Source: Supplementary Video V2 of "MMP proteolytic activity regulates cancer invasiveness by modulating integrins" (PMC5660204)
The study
The authors culture human cancer cell lines on collagen I-coated polyacrylamide gels of different stiffness and test what MMP catalytic activity does in them, using the broad-spectrum MMP inhibitor GM6001 dissolved in DMSO.

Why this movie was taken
It is the vehicle control in a set of random-motility movies (untreated, DMSO, GM6001). It shows MDA-MB-231 cells, a highly invasive breast cancer line, sparsely seeded on a stiff gel (4.6 kPa) with DMSO only, in medium with 2% serum. Cells had about 8 h on the gel before filming. Single panel, transmitted light with a 20x objective, no fluorescent marker. By the methods, one frame every 10 min for 3 h (19 frames); no clock is printed. Coloured dots and lines are overlays that appear to come from manual tracking of individual cells in Fiji; the colours seem only to tell tracks apart. Not every cell is tracked. Scale bar 50 µm.

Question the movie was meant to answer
How do these cells move on a stiff gel without MMP inhibitor, in speed and in directionality?

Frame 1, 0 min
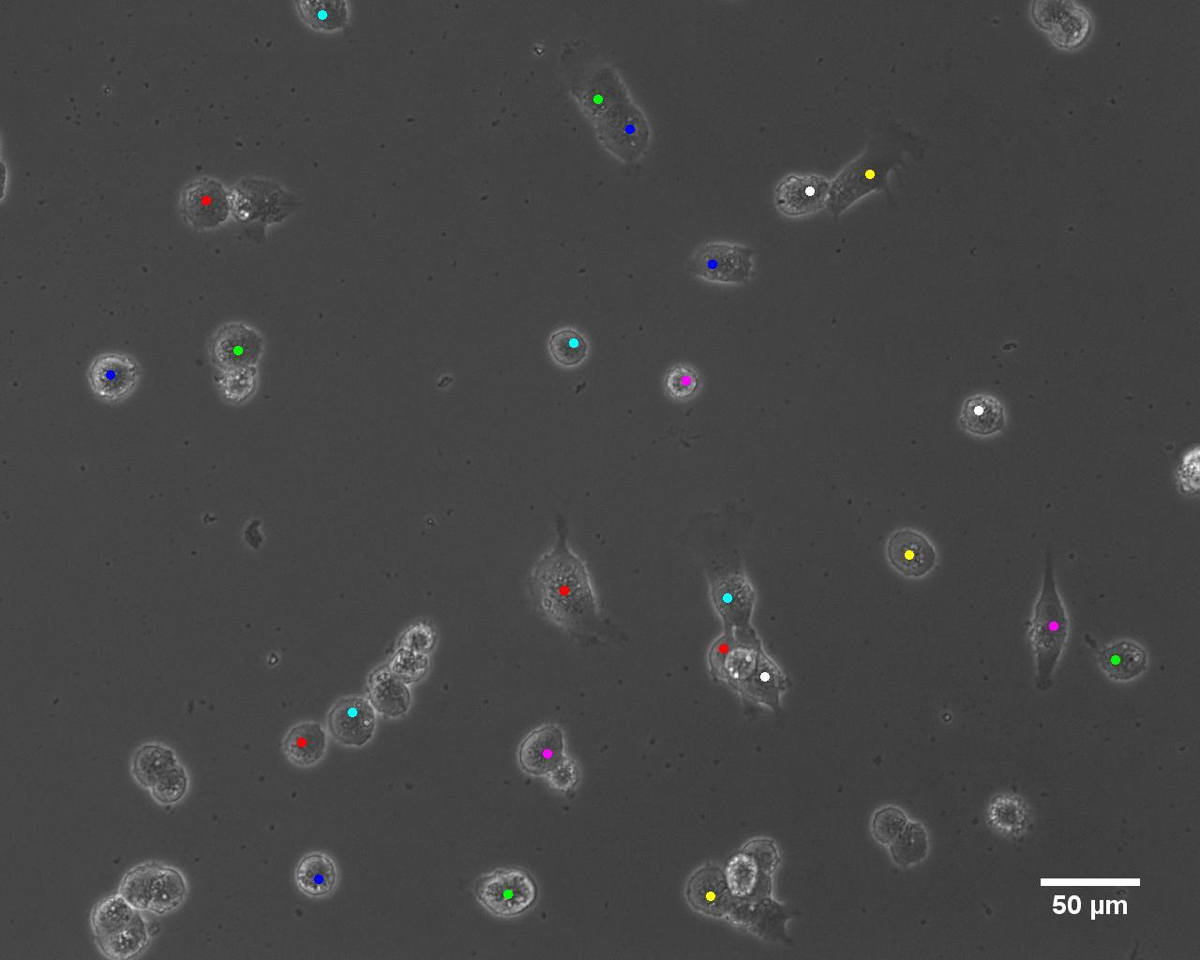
MDA-MB-231 cells are mesenchymal-like breast cancer cells that crawl as individuals. From other work, integrins, notably α2β1, grip collagen I, actin polymerisation pushes a thin lamella forward, and myosin II pulls on the adhesions and retracts the rear. A stiff substrate resists that pull and so usually strengthens adhesion and spreading. MMPs can cut collagen and cell-surface proteins, but not the polyacrylamide itself, so any role here would probably act through the thin collagen coat, receptors or signalling rather than by clearing a path. DMSO leaves MMP activity uninhibited, so this movie sets the baseline speed and directionality.

About 8 h after seeding, the population is strikingly mixed. Most cells are still compact and rounded, roughly 20 µm across with bright phase edges, singly or in pairs and short chains; they may be weakly adherent, slow to spread, or in some cases dividing or dying. A minority have spread and polarised: one spindle cell stretches about 70 µm between two tapered ends, a broad cell has thin extensions at opposite sides, and the uppermost cell of a central cluster spreads a faint, fan-shaped lamella away from its neighbours. These shapes suggest readiness to migrate, but a single frame cannot show which end leads or whether any cell is moving.

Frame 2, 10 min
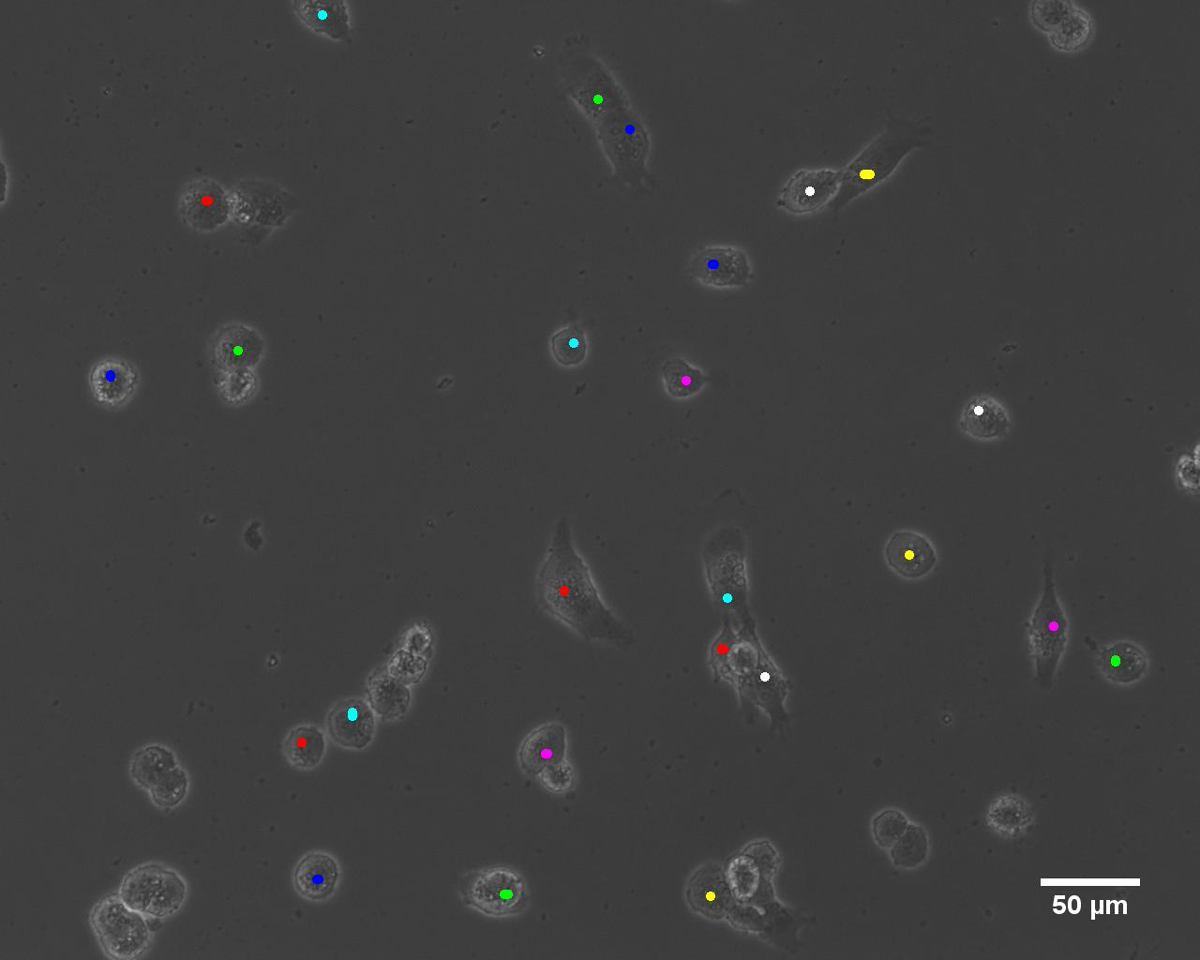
The uppermost cell of the central cluster has begun to crawl: its body advances roughly 12-15 µm into the area its lamella covered at 0 min, while its rear stretches into a thin tail still joined to its neighbours. The fan narrows as the body moves up, which fits front adhesions holding while myosin II pulls the body forward, with rear release lagging. Its tracking dot has not followed, so the overlay seems to trail the cell.

Elsewhere, cells are remodelling more than travelling. The broad cell widens its lower extension into a lamella without much body movement, and the topmost touching pair lengthens at both ends. The rounded cell beside the elongated one at upper right flattens, and a small round cell nearer the centre sends out a pointed protrusion, so some compact cells were evidently viable and slow to spread. Most others, and the spindle cell, hardly move, so an elongated shape alone does not mean rapid migration.

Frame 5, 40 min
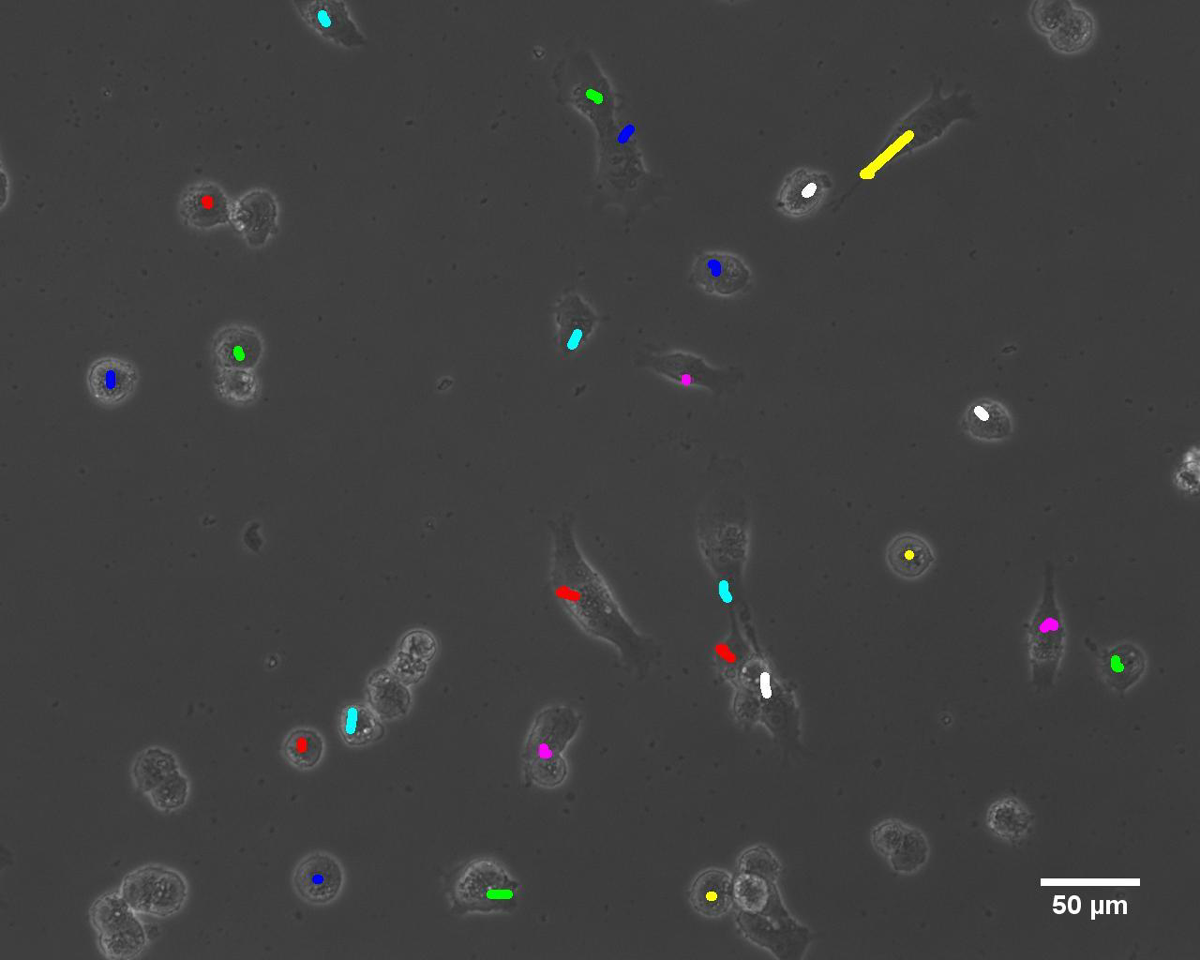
The long upper-right cell now completes a crawl: its body travels about 30 µm along its own axis, near 1 µm/min, away from the neighbour it was touching. Its front advances ahead of the body, and contact breaks between 20 and 30 min, leaving a thin tail, consistent with delayed adhesion release behind a traction-bearing front. Its track catches up in one jump at 40 min. The neighbour then rounds up, so its flattening at 10 min was transient, perhaps partly a stretch imposed by the contact.

The upper cluster cell gains only about 12 µm, its tail still tethered behind an extending lamella. The small central cell with a pointed protrusion becomes a roughly 50 µm spindle with opposing protrusions but barely travels, whereas its rounded neighbour spreads and shifts upward. The topmost pair narrows at its junction.

Protrusion is reversible: the right cell of the left-hand pair extends downward, then retracts between 30 and 40 min. Most rounded cells stay put, so speed varies widely even without inhibitor.

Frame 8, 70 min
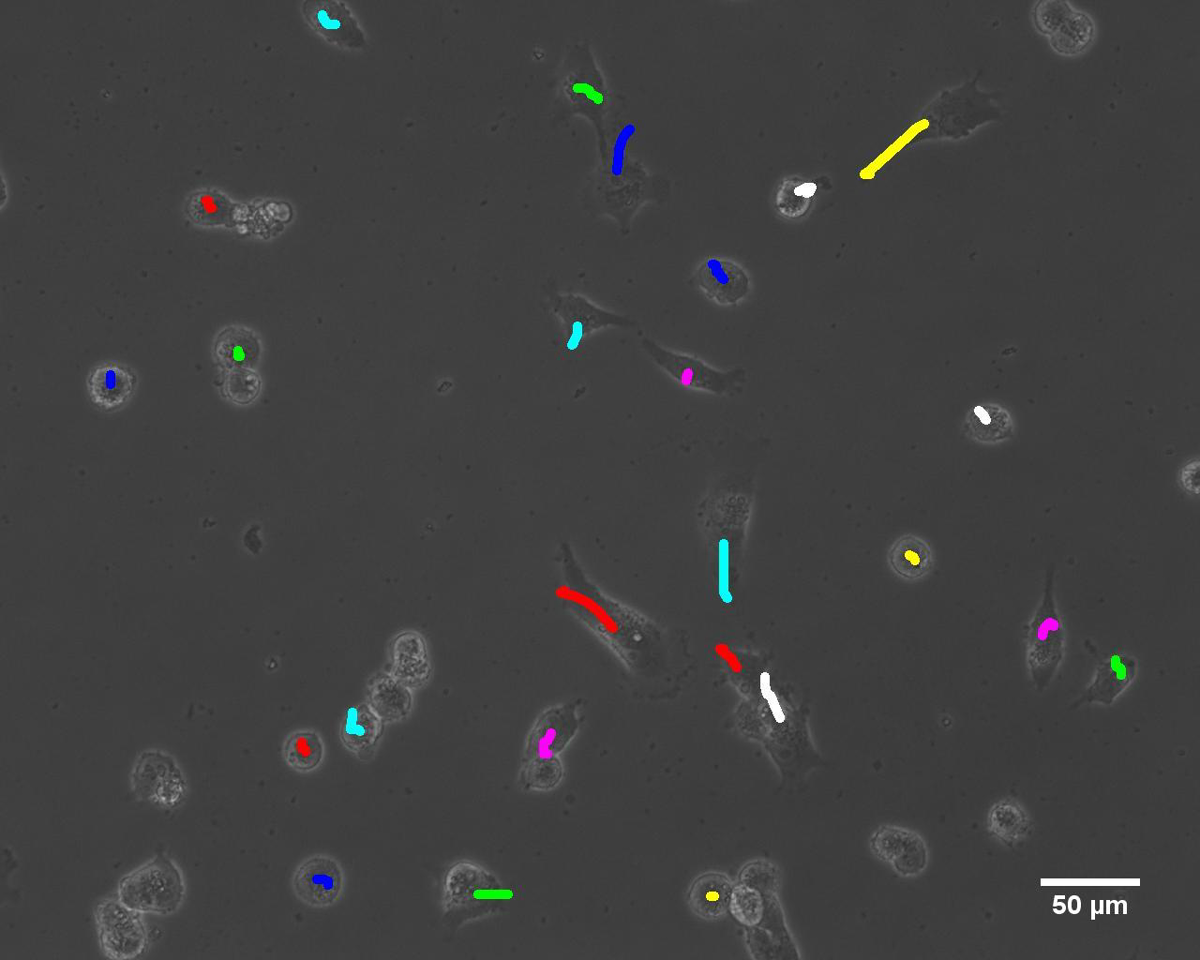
The central cluster now disperses as its outer cells crawl apart. The upper cell's tail thins and lets go between 50 and 60 min, but its body advances steadily by about 5 µm every 10 min before and after, about 15 µm in all, so the tether probably did not limit its speed. The lowest cell heads the opposite way behind a spreading lamella, its nucleus travelling about 19 µm, and a round cell lying on the cluster flattens into it. The lower cell of the topmost pair also leaves its neighbour, by roughly 18 µm, still joined by a thin bridge.

The broad central cell turns its earlier polarity into travel: a wide lamella spreads at its lower end and the body follows by about 20 µm, near 0.7 µm/min. The upper-right cell slows to about 0.5 µm/min as its front broadens and its path bends slightly.

Spreading continues too: a round cell beside the far-right spindle breaks symmetry and pushes out a protrusion. A small upper-central cell extends a thin process toward its spindle neighbour. In the left-hand pair, the right cell breaks into rounded blebs, possibly early apoptosis, and one cell of a lower-left doublet also turns vesicular.

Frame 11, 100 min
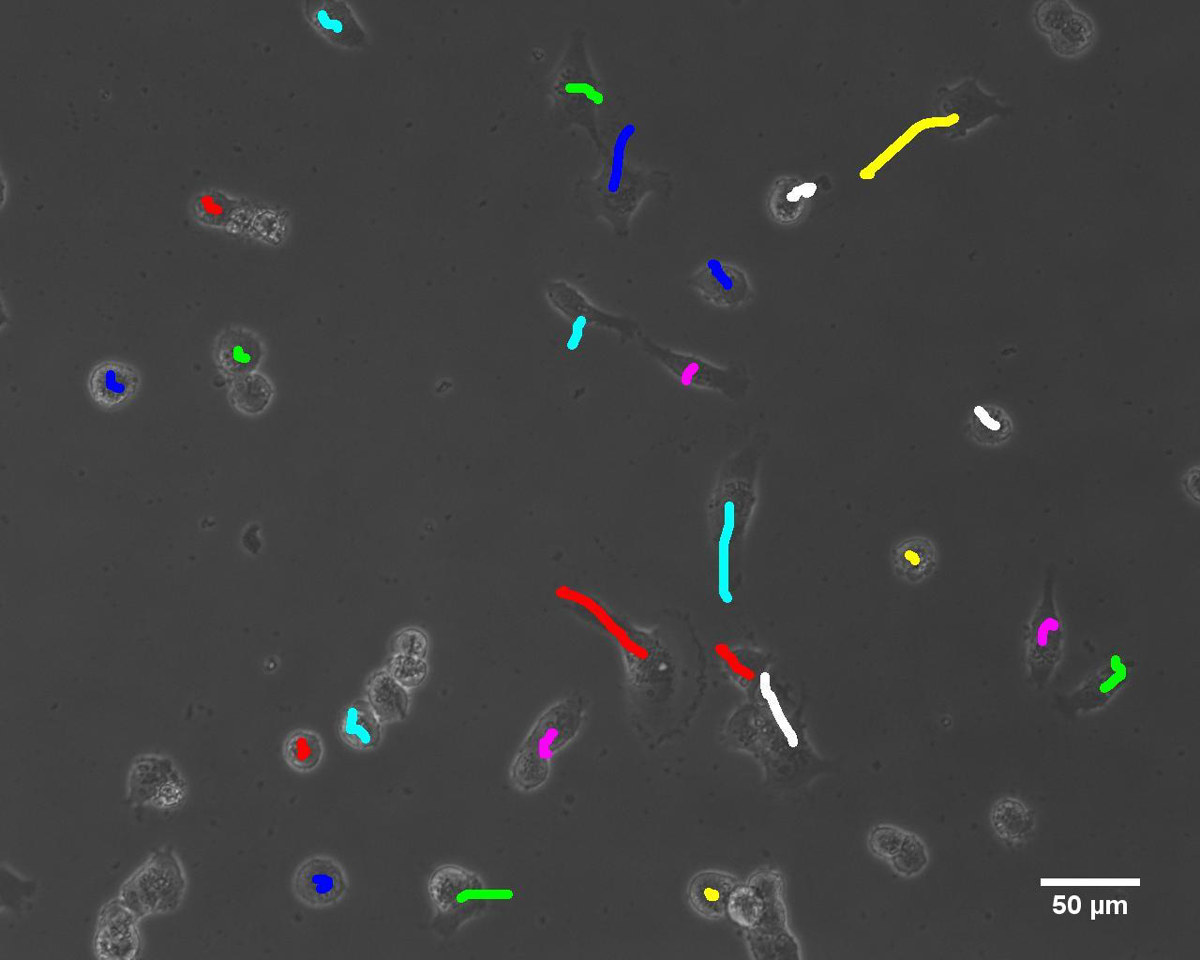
The broad central cell keeps migrating while its front remodels. Its lamella widens into a broad crescent and its body, followed by a granule near its centre, advances about 20 µm, roughly 0.7 µm/min, as the rear narrows to a tail. The front expands along its lower side and the path bends downward, so protrusion bias, probably set by Rac/Arp2/3-driven actin, steers the cell gradually without repolarising it. Its last 10 min step is the shortest, about 4 µm.

Other movers pause. The freed upper cluster cell narrows and gains only about 6 µm, so losing its tether did not produce lasting acceleration. The upper-right cell shortens, slows and turns slightly.

Rounded cells do not all stay idle. The one beside the far-right spindle finishes converting into a spindle and begins to travel, so some slow starters become migratory within this film. A cell near the lower edge creeps steadily sideways while its body stays rounded beside a lamella on one flank, so travel does not require an elongated shape. The two small bodies at the top of the left-hand chain, already distinct at 0 min and overlapping at 60-70 min, separate again, which is no evidence of division. The blebbing left-hand cell turns granular without respreading, which favours apoptosis, and the lower-left doublet cell breaks into bright, granular blebs.

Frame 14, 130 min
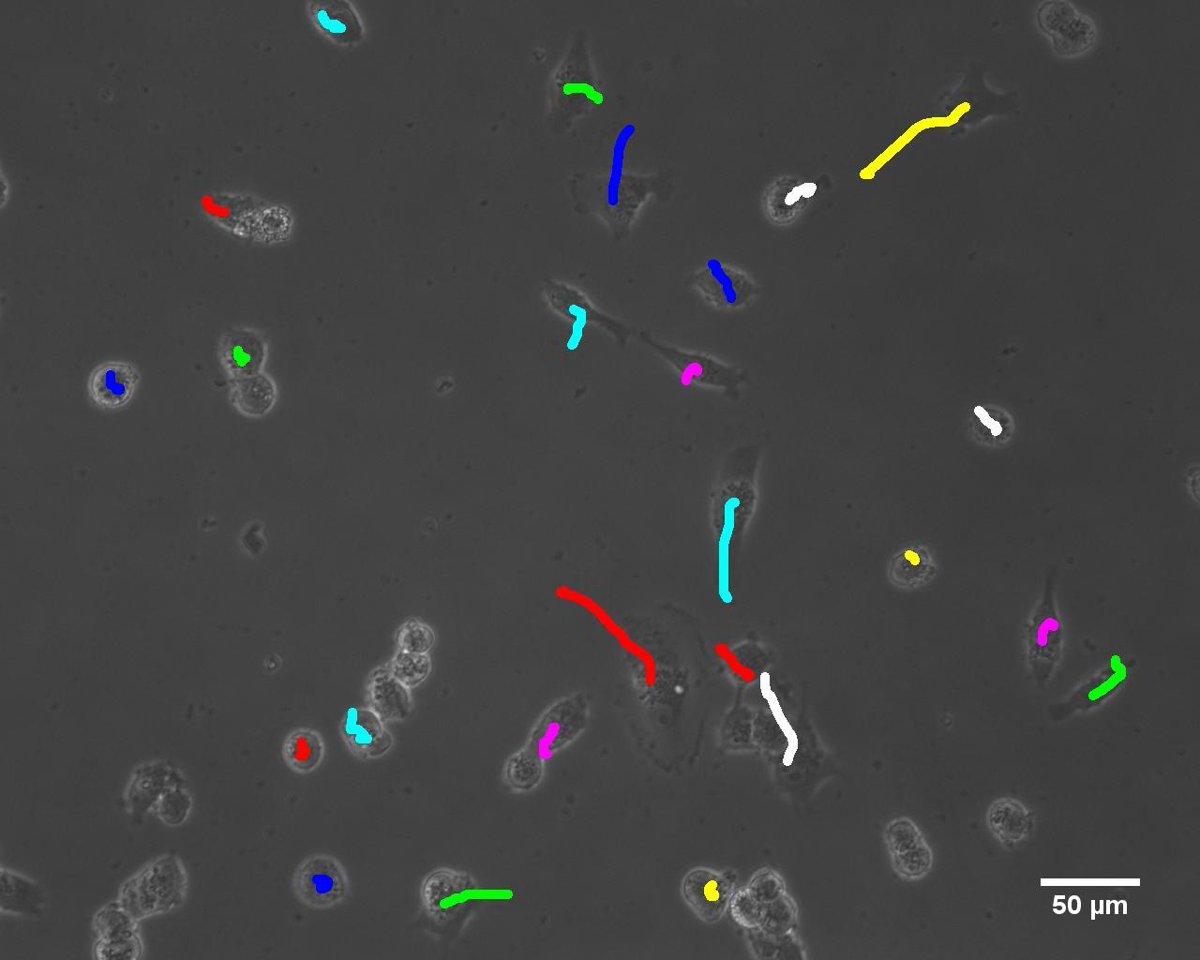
The broad central cell withdraws its rear while its heading bends further. Its long tail shortens from 100 min and is essentially gone by 130 min, but the central granule keeps an even pace of 4-5 µm every 10 min, about 14 µm in all, so tail withdrawal brings no visible burst of speed. Rear adhesions probably yield gradually to myosin tension rather than snapping. The cell becomes broader and less clearly polarised, with its lamella extending mainly downward.

The cluster to its right loosens until gaps and a thin connection separate its cells, and its lowest cell slows, the nucleus moving only about 7 µm behind a spread lamella. The topmost pair completes its separation when the thin bridge parts between 100 and 110 min. The two central spindles do the reverse, their facing processes meeting tip to tip by about 120 min. The upper-right cell turns upward and slows to about 0.3 µm/min, while the freed upper cluster cell essentially stalls.

A rounded doublet at lower right swivels without spreading, suggesting weak adhesion. The elongated body left of the broad cell develops a deeper waist between a spread and a round part, which have been distinct since 0 min, so two attached cells are probably pulling apart. At lower left, the blebbing doublet cell abruptly turns smooth and grey by 130 min.

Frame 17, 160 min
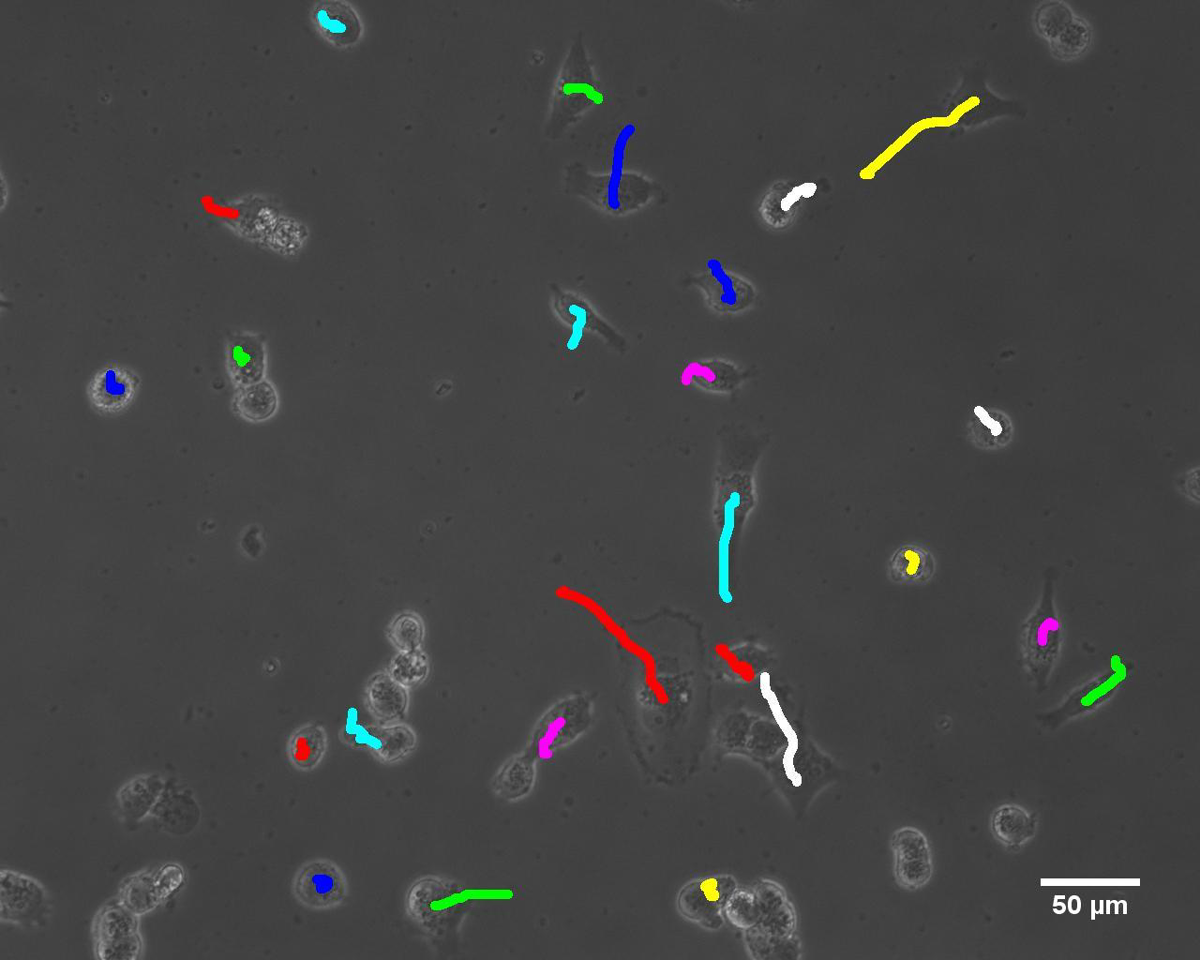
The broad central cell loses its single front and stalls. Its body and central granule each shift only about 3 µm between 130 and 140 min and about 2 µm per step after that. A thin, ruffled lamella now rings most of the cell, so actin protrusion persists but probably no longer pulls in one direction. Two round outlines, each with a nucleolus-like spot, flank the granular centre, so this large cell is probably binucleate.

The two central spindles lose their contact between 140 and 150 min, and the response is one-sided. The lower cell withdraws its whole process, about 20 µm, into a compact oval while its body stays put, then shifts about 4 µm away from the former contact by 160 min with its front still extended. The upper cell's process barely shortens. This fits release of the lower cell's tip and myosin-driven retraction better than a tense link snapping, which should have let both sides recoil.

The lowest cluster cell drifts only about 6 µm, mostly sideways, the upper cluster cell rebuilds a broad front but gains only about 3 µm, and the upper-right cell about 5 µm. The chain's lowest cell pushes a granule-filled lobe out through a constriction at 150 min, then swings under its neighbour, resembling large blebbing on weak adhesion. The smooth lower-left cell swells to about 23 µm as a flat grey disc, which suggests lysis; apoptotic cells that are not cleared can progress to secondary necrosis (PMC5216131).

